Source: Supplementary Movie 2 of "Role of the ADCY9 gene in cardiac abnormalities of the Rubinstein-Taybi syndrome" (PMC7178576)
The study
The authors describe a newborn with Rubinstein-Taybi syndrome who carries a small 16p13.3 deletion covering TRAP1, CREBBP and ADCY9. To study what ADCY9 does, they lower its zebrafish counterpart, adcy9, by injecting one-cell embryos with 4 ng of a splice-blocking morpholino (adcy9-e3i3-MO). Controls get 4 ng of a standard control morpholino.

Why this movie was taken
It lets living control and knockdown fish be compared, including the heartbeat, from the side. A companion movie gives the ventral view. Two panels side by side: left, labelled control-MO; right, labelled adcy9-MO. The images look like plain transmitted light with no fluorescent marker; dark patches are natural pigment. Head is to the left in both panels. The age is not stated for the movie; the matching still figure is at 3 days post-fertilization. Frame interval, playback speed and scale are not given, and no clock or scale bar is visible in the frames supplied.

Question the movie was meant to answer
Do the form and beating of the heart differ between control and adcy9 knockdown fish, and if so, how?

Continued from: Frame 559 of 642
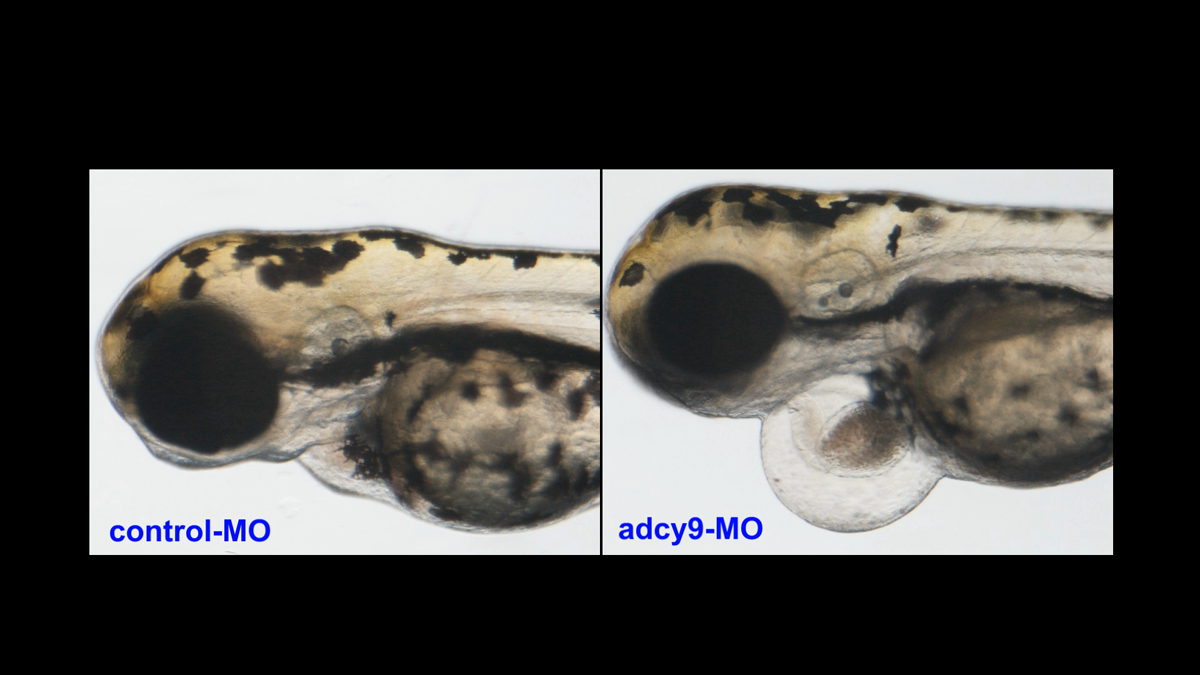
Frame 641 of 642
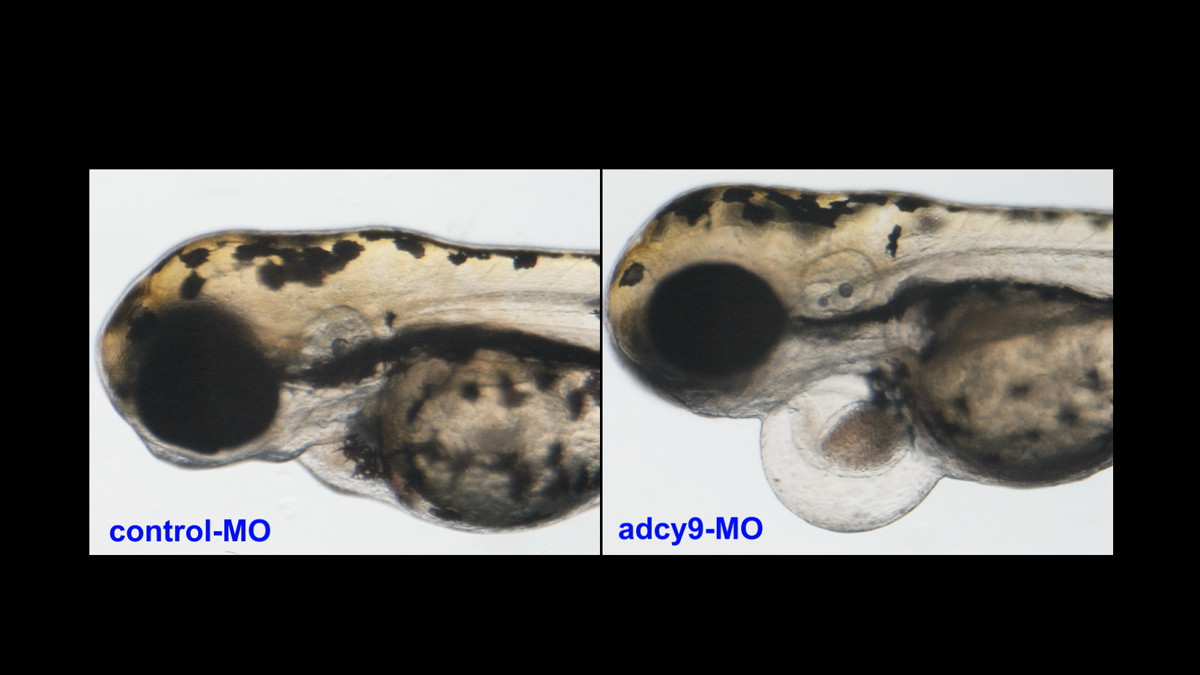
The knockdown heart ends the recording still beating in the same order, so the movie points to altered heart form, a slower beat and probably poor forward flow, not arrest or lost conduction. In the last beat the atrial roof caves in while dense blood remains at the inflow, and a stream of red cells crosses to the ventricle. The atrium is full again while the ventricle is still tinted; the ventricle then pales to about its usual resting trace of blood.

The drawn-out chambers and oedema persist, while the control heart stays compact. Across the recording a knockdown beat lasts about 15.6 frames and a control beat about 11.7, a rate about a quarter lower if the panels share one speed. Reduced Adcy9 could disturb looping or, through lower local cAMP and PKA activity, slow the pacemaker or weaken contraction, but pericardial fluid can itself stretch the heart and hinder filling, so cause and consequence remain tangled. Stroke volume cannot be compared, and one fish per group in this view cannot exclude morpholino off-target effects; more fish and an adcy9 mRNA rescue would test that.

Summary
The embryonic zebrafish heart pumps as a sequence: the atrium receives venous blood from over the yolk, contracts from its inflow end, loads the ventricle, and the ventricle then ejects toward the arches. In the knockdown fish, this order survives. Between frames 5 and 9 the atrium contracts, passes blood forward and begins refilling; by frame 13 the ventricle has nearly cleared while the atrium packs with blood, and both then rest. This repeats about every 15.6 frames, some 41 beats, without pauses or progressive decline. Since each image lasts about four frames, differences in depth between beats may come from sampling, and the stillness in frames 1–5 is one repeated image.

From frame 1 onward, the knockdown heart has drawn-out chambers within a fluid-swollen pericardium, with dense blood in the atrium and little in the ventricle. The control heart stays compact in a shallow sac, but its beat can be followed: blood alternates between a ventral chamber, probably the ventricle, and a dorsal one, probably the atrium, about every 11.7 frames. The knockdown state is therefore stable: rhythm and conduction persist, but the beat is slower, looping looks incomplete and forward flow is probably poor.

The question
The movie answers form and relative rate, but not strength. Heart form clearly differs: frames 1, 127, 455 and 641 all show compact, overlapping control chambers against stretched, separated chambers and marked pericardial oedema in the knockdown fish. Knockdown beating is regular and ordered, so arrest or conduction block is excluded for this recording. It is also slower, by about a quarter, throughout. The companion ventral movie shows the same difference (about 15.9 against 11.8 frames per beat). Both panels refresh their images at the same interval, but a shared playback speed is assumed, and the control is sampled only about three times per beat. There is no timebase for beats per minute, and stroke volume is not measured. Adcy9 loss could disturb looping or cAMP-dependent pacing and contractility, but oedema could also stretch the heart, and one fish per group in this view cannot exclude off-target effects.

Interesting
First, the slower beat fits a pacemaker role for Adcy9. Mice lacking Adcy9 have a mildly slow heart and slower early ventricular filling but no structural defect, although Adcy9 makes under 3% of cardiac adenylyl cyclase activity (PMC5514062). The malformation here is therefore not simply predicted from mice. Zebrafish also carry two adcy9 genes, with adcy9b the main one outside the brain (PMC13356687), so which copy was lowered matters. I am fairly sure of the rate difference and unsure of its cause; heart rates in many fish before oedema appears, with mRNA rescue, would tell.

Second, the atrium refills while the ventricle is still tinted (frames 127, 637), and for about half of each beat it sits full beside a nearly empty ventricle. Normal venous return could do this, but so could a leaking atrioventricular canal; reversed flow there is normal on days two and three, before valves mature (PMC2773122). I am moderately sure of the timing and unsure of backflow; high-speed tracking of labelled red cells would separate them.

Third, a clear rim separates the atrial roof from the red cells (frames 455, 559) and hardly changes width from early filling to rest. It could be plasma or retained cardiac jelly, which would suggest delayed maturation. The rim is certain, its identity is not; labelled endocardium and myocardium, with hyaluronan staining, would tell.

Fourth, the knockdown eye covers about 15–18% less area than the control's, while its ear looks no smaller (frame 1). Reduced growth, poor circulation or morpholino toxicity could explain it, as could tilt or magnification. Confidence is low; measure many larvae, with mRNA rescue and an adcy9 mutant.

